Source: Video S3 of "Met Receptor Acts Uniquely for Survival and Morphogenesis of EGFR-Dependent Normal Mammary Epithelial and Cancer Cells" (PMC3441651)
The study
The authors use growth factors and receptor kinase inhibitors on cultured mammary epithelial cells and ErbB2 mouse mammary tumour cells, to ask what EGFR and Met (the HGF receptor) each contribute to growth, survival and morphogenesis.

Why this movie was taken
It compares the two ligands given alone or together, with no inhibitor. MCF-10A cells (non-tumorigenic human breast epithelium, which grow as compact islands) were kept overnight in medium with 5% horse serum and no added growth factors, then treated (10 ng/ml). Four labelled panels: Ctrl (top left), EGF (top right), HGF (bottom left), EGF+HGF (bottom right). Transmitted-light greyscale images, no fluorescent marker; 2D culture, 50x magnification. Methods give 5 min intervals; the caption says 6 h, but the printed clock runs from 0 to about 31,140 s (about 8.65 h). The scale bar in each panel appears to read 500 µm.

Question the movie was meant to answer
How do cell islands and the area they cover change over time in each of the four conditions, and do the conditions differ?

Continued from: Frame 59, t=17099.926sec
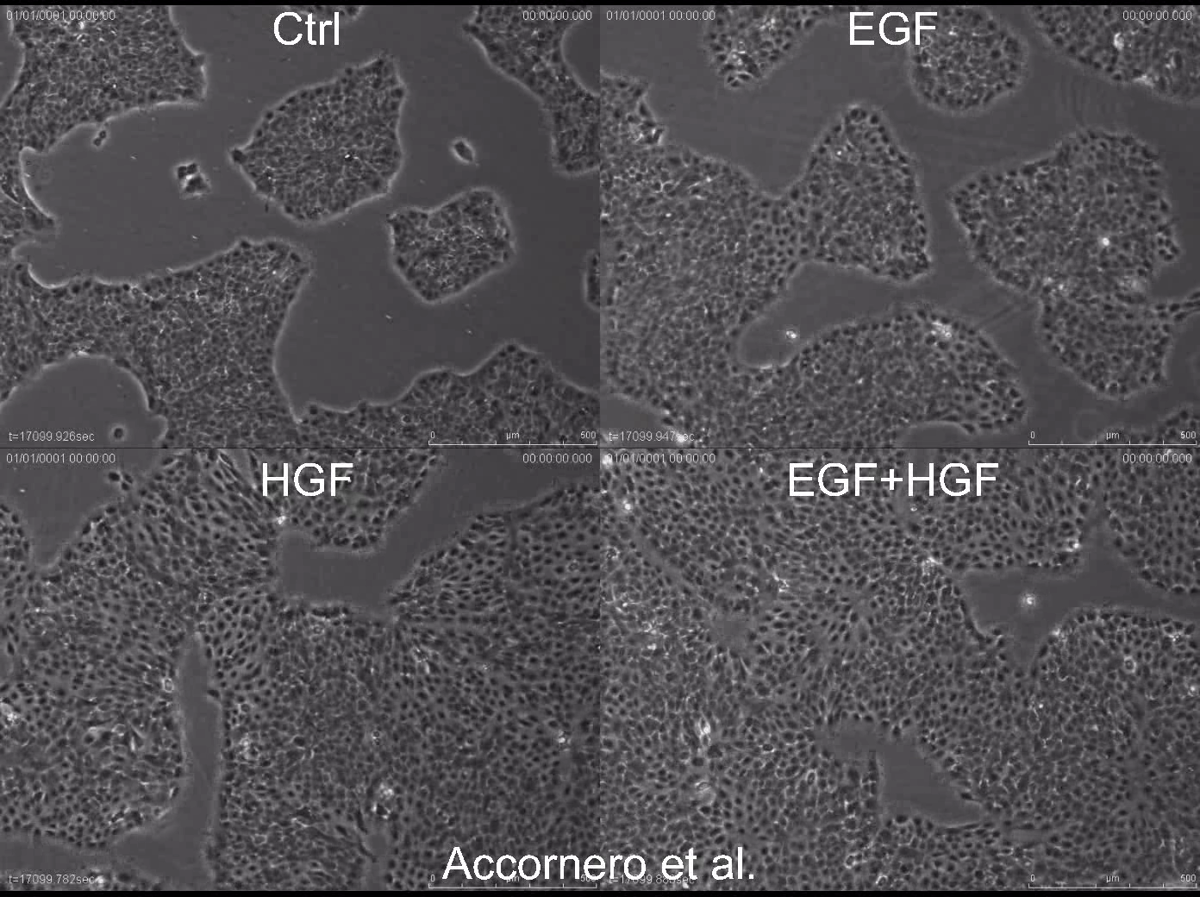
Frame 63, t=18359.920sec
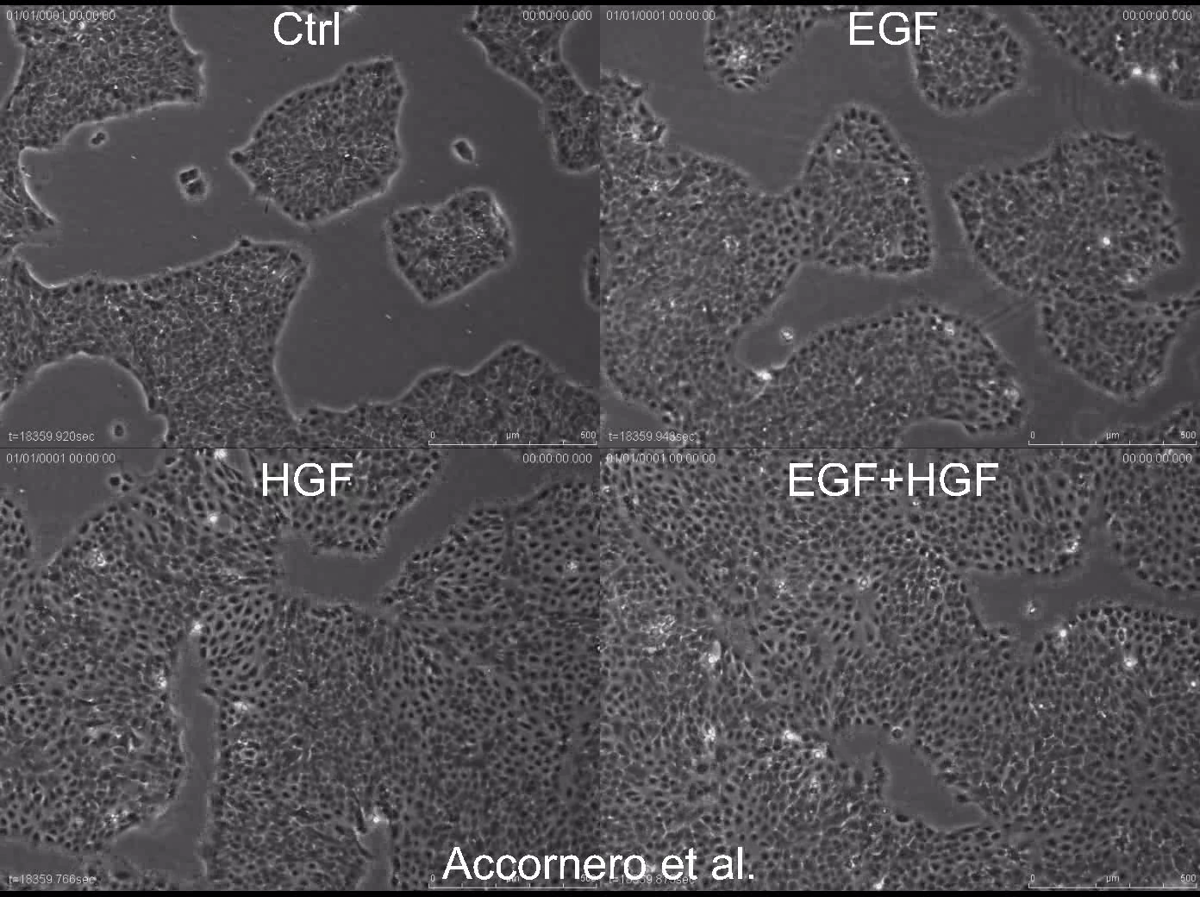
With both ligands, the sheet now finishes closing its smallest pocket: by 306 minutes rim cells have covered the last bare patch, leaving continuous epithelium. The trapezoid gap also loses about a third of its area as its lower tail fills, and the larger pocket loses strips along its flanks. Small holes probably seal first because facing rims have only a few cell widths to cross, so closing them says little about whether EGF adds to HGF.

Several cells near the sealed pocket and beside the larger one round up and brighten while their neighbours stay joined. That fits mitotic rounding or extrusion, but no daughters or detached cells can be followed. The loner in the trapezoid gap becomes less bright and is still undivided.

HGF fronts advance around the upper open space, which shrinks by about a fifth, while the small inlet at the lower edge reopens a little beside a bright, rounded cell. EGF islands are expanding again: the notch under the triangular island narrows by about a tenth as the island smooths its lower corner. Control islands hold their area.

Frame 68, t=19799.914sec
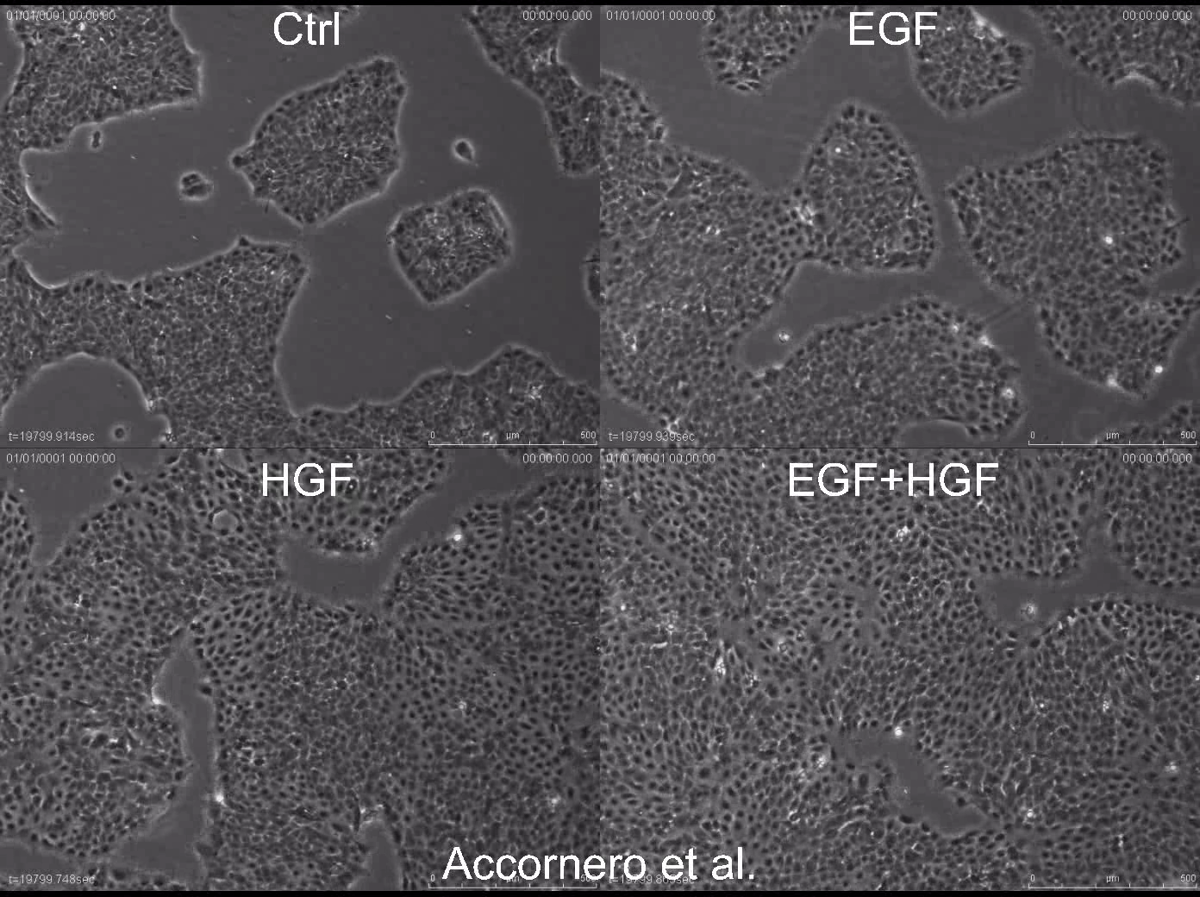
Sheets with both ligands go on closing their remaining space, by narrow strips, through 330 minutes. Rim cells fill part of the blunt end of the trapezoid gap, and the larger pocket thins slightly, all without cells leaving the epithelium. The loner in the trapezoid gap elongates and then rounds again, so it is alive and attaching weakly or cycling between protrusion and contraction. No daughter is resolved.

HGF fronts are uneven. They still advance around the upper open space, but the corridor's left flank pulls back near its upper end, beside a bright rounded cell, while the opposite flank edges inward. Local rounding or loss of adhesion may let tension retract that margin, although the bridge above stays intact.

With EGF, sheets keep gaining area after their earlier pause: the notch narrows by a further seventh or so, and the triangular and right-hand islands draw nearer to each other. Bright cells gather where the triangular island meets the large sheet, perhaps dividing or being extruded. Control islands hold their area while their small neighbouring cell groups reshape, so these cells remain active without sustained spreading.

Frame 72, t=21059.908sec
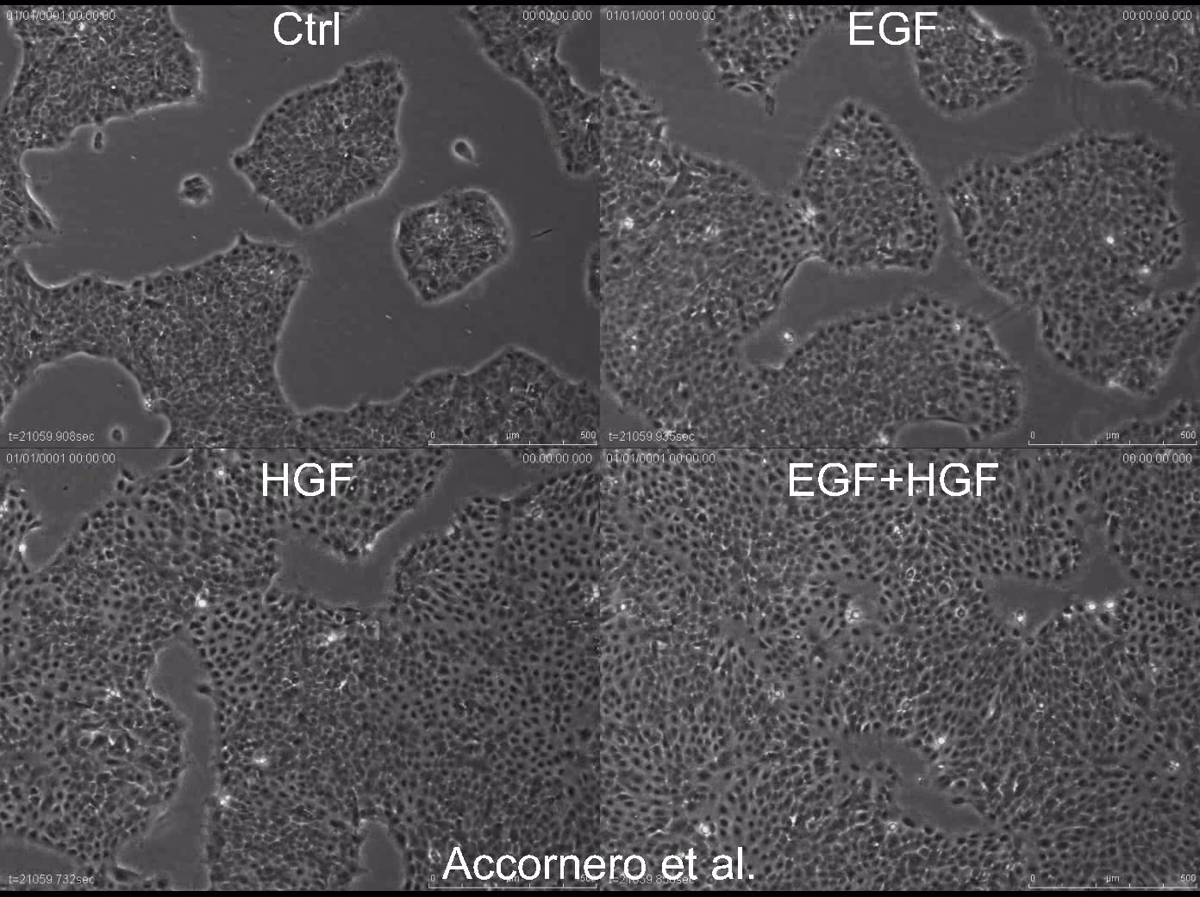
With both ligands, the sheet keeps closing in on its trapezoid gap through 351 minutes. Rim cells narrow its outer arm almost to a seam, while the larger pocket changes little. Two or three cells round up side by side along the lower rim of that arm. The loner becomes compact and bright again, still without a resolved division, which fits weak, fluctuating adhesion. The rounded rim cells may be entering mitosis or losing adhesion, but their neighbours stay joined.

HGF sheets now stop gaining and begin to pull back in places. The bright cell beside the corridor is gone and the flank there stays withdrawn, widening the upper end. A side inlet opens beside another bright cell, with rim cells bowed along its edge. Local tension probably outweighs protrusion there, although the bridge holds.

EGF sheets gain instead. The triangular and right-hand islands advance on each other until only a narrow channel, about 40 µm wide, separates them, and the notch below shrinks. Bright cells at the rim of the lower island disappear while the margin stays intact, and a small cell group protrudes from an upper island. Control islands hold their area, and the smallest softens its corners.

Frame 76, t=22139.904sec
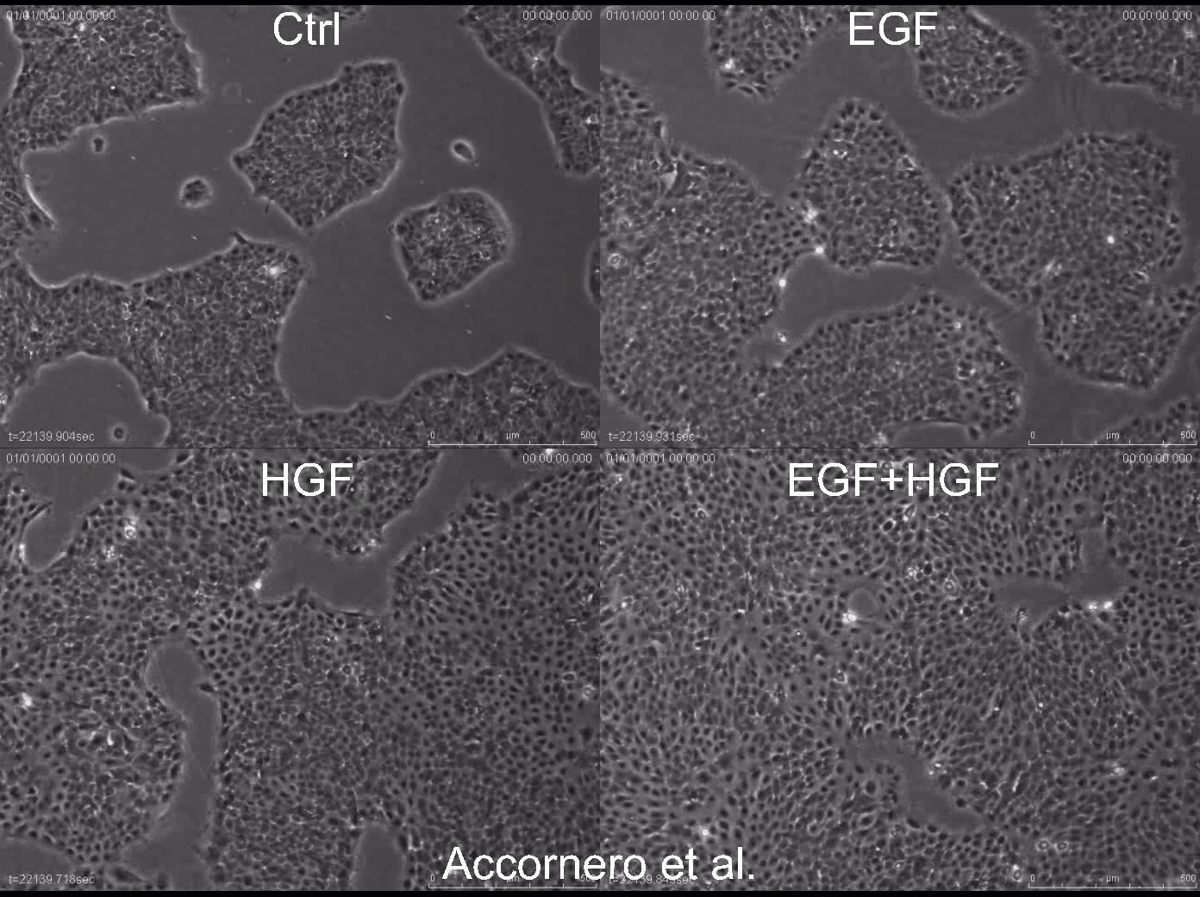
By 369 minutes, the sheet given both ligands is splitting its trapezoid gap in two: facing rim cells nearly meet across its middle, leaving two smaller spaces. The loner there stretches toward the rim and touches the sheet. The larger pocket narrows a little. Beside a bright cluster, however, a smooth round clearing about 90 µm across appears within one frame interval. It could be a hole left by rounding or extruding cells, or a blister raised by a dying cell; the contrast cannot separate them.

With HGF, a cell at the blind end of the upper open space rounds and brightens, and the margin beside it draws back while the lower rim bulges forward. The corridor's upper end and the side inlet also widen. This repeats the earlier pattern and supports local loss of adhesion under tension, so losses now outweigh gains.

EGF sheets keep expanding: rim cells of the triangular and right-hand islands leave only a sliver of substrate between them, and the notch's tail fills. The protruding cell group retracts and bright cells appear along the notch. Control islands hold their area.

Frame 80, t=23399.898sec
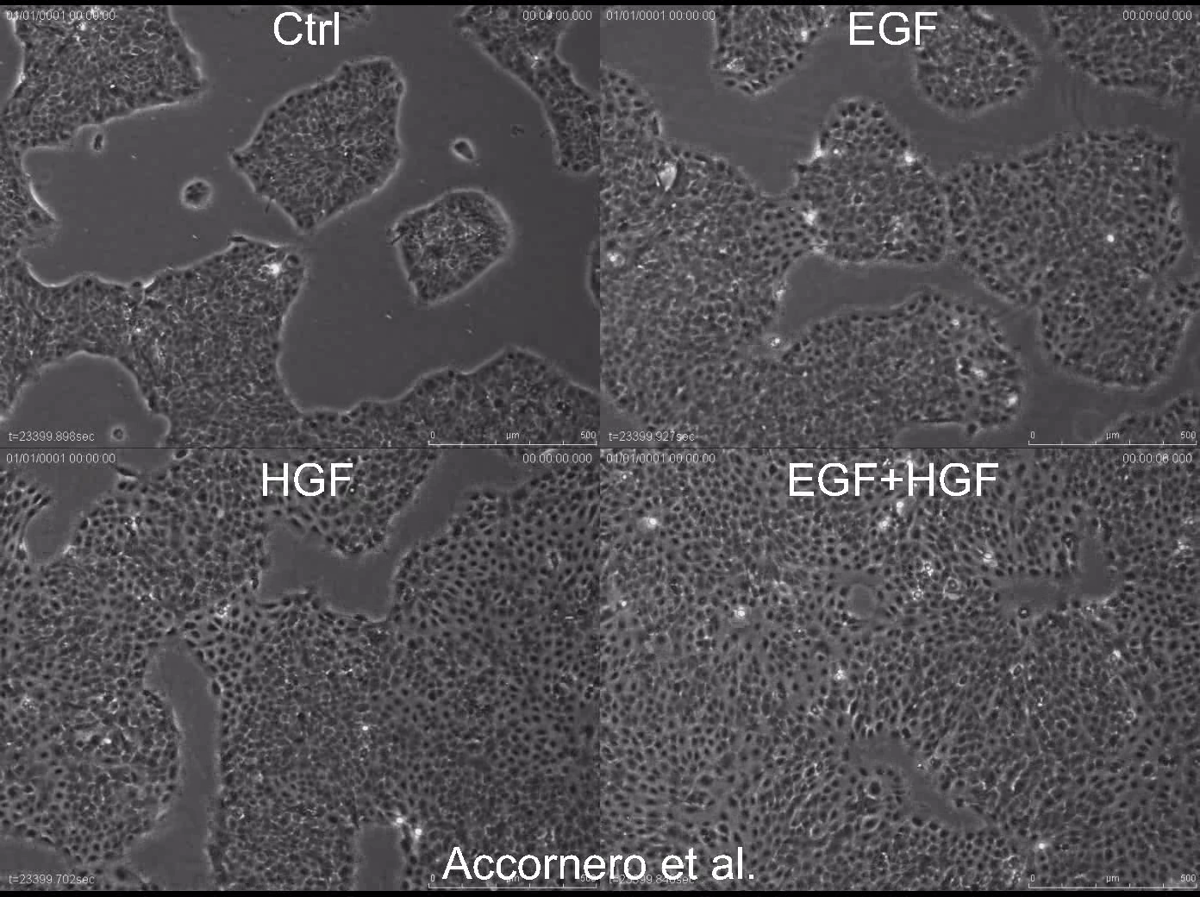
EGF islands fuse in this interval: by 390 minutes the triangular and right-hand islands have met along their facing flanks, and the large sheet, triangle and right-hand island are one continuous epithelium. The notch's tail also fills. Bright cells appear on both upper flanks of the triangle and its margins pinch inward there, so local loss and overall gain go on together.

With HGF alone the sheet loses ground. The bright cell at the blind end of the upper open space disappears and that margin stays drawn back, and the corridor's left flank retreats further, widening it by about a fifth. The bridge holds, consistent with junctions carrying tension after local adhesion is lost.

With EGF+HGF, the bright cluster beside the round clearing fades and is gone, yet the clearing stays about the same size. Its cells should have helped cover that space had they simply re-flattened, so detachment or death is more likely, though unproven. The rounded cells along the trapezoid gap's lower rim also largely fade, and its spaces narrow only slightly. Controls remain essentially unchanged.

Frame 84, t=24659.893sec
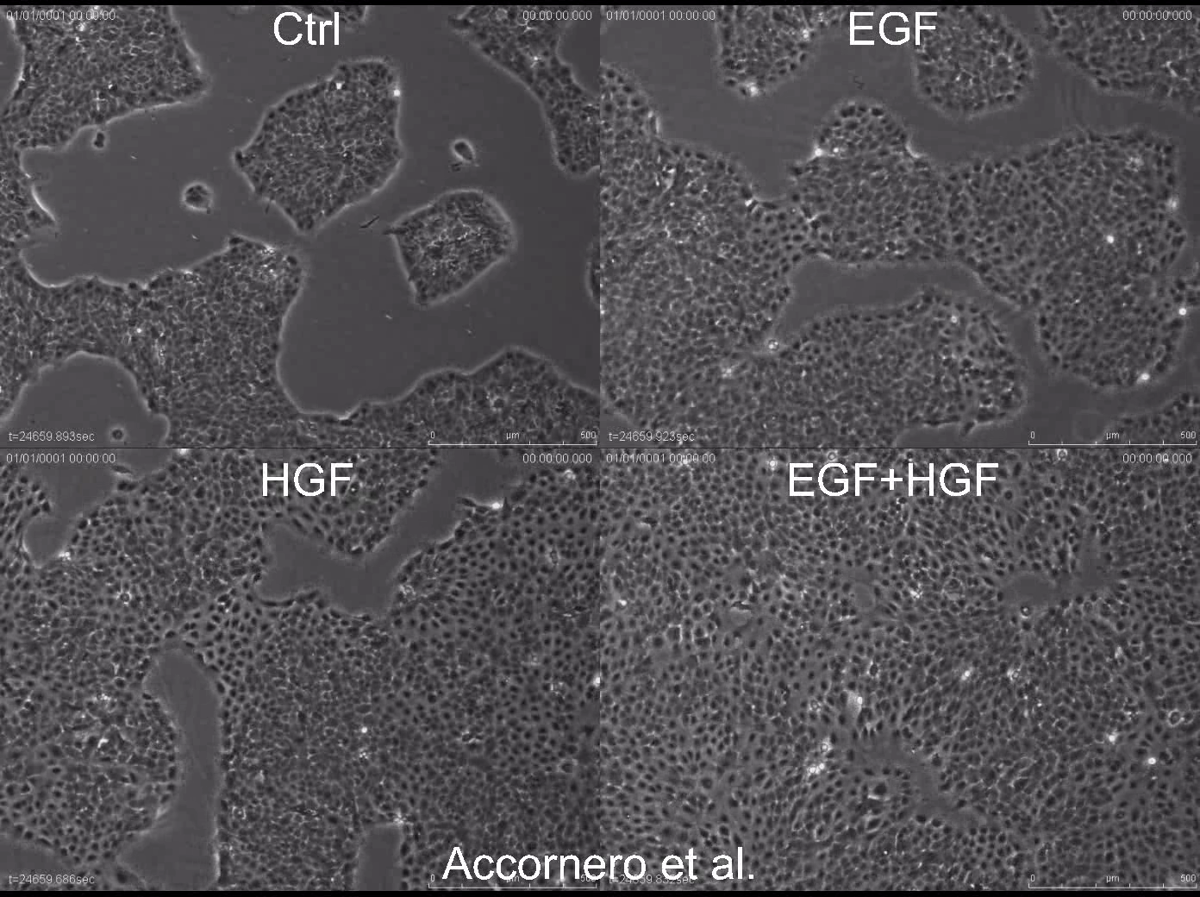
The sheet given both ligands repairs its small defect by 411 minutes. Neighbouring cells close in until the round clearing beside the lost bright cluster is much smaller, though still visible. The cluster has not returned, so this fits neighbours crawling and flattening into vacated space, as epithelia often do after extrusion, or a blister settling. Rim cells also reduce the outer part of the trapezoid gap to a small remnant, while its inner part barely changes and keeps a rounded cell at its lower rim. The larger pocket shortens and thins even though bright clusters collect along one flank, so local rounding does not stop closure.

With HGF alone, the corridor and upper open space stay widened, and the rims show no fresh advance.

With EGF, the new seam between the triangular and right-hand islands disappears among ordinary neighbours, and the slit beneath them narrows by about a sixth, so spreading continues even though the triangle's cap stays pinched. The bright cells between the triangle and the large sheet disappear while that contact holds. A control island extends a thin process from one corner without advancing, so protrusion there is not becoming sustained spreading.

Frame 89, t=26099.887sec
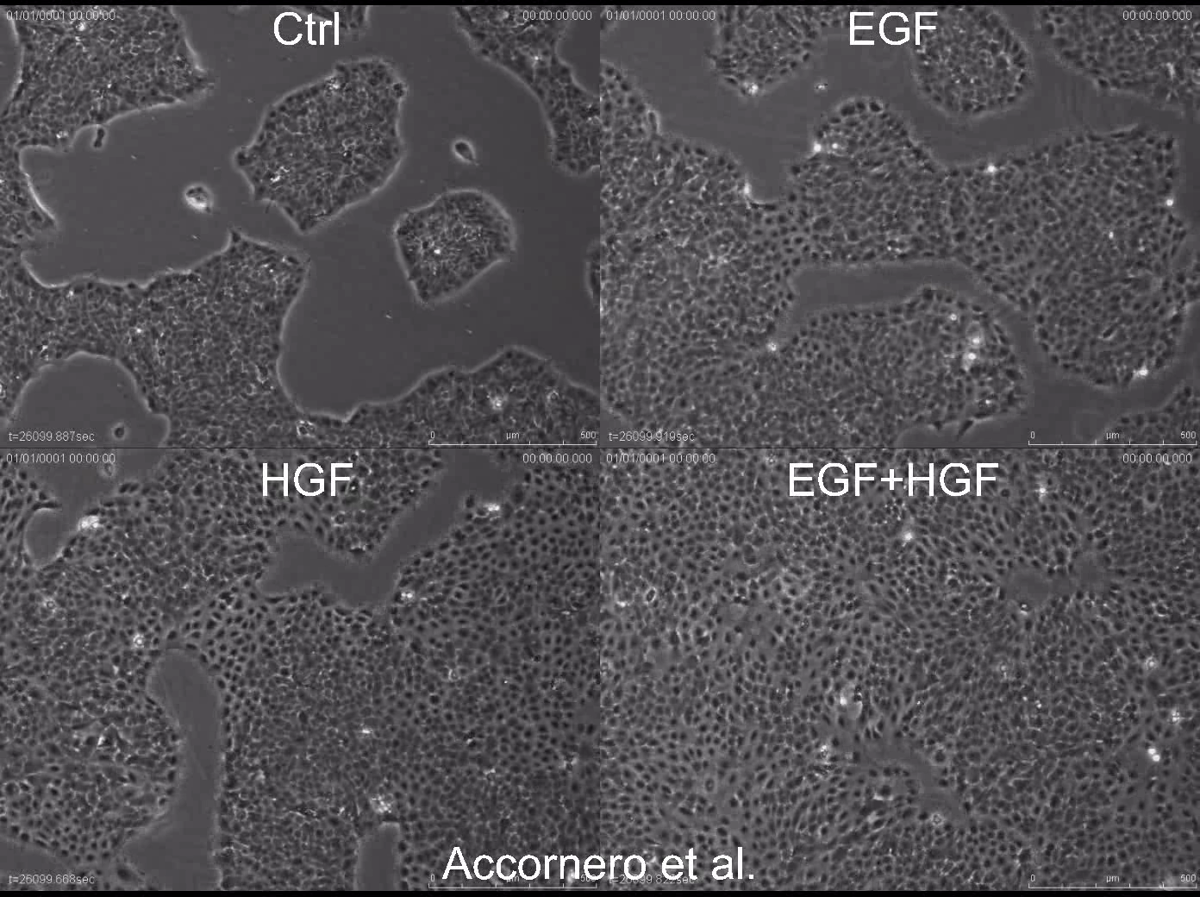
With HGF, the sheet makes a few local gains although its spaces stay widened overall. Cells overhang the neck of the side inlet until it is nearly pinched into a separate pocket by 435 minutes, despite a bright, rounding cluster beside it. Rim cells also round off a pointed end of the upper open space, while the corridor barely changes.

With both ligands, the larger pocket and trapezoid remnants narrow slightly, and most of the bright cluster beside the pocket fades without leaving a visible gap. Elsewhere, one round cell gives way to a bright pair within about 10 minutes. The pair may be daughters, although a neighbour rounding up alongside or apoptotic fragments could look similar.

With EGF, the slit under the joined islands keeps narrowing, losing about a fifth of its area, so the sheet is still advancing. One flank of the triangular island's cap smooths as its bright cell disappears, and rounded cells accumulate near the lower island's tip.

The control island's thin process lengthens, then vanishes, and its corner becomes rounded. Probably it lost adhesion and cortical tension pulled the edge in, so control cells can protrude but do not convert this into lasting advance.

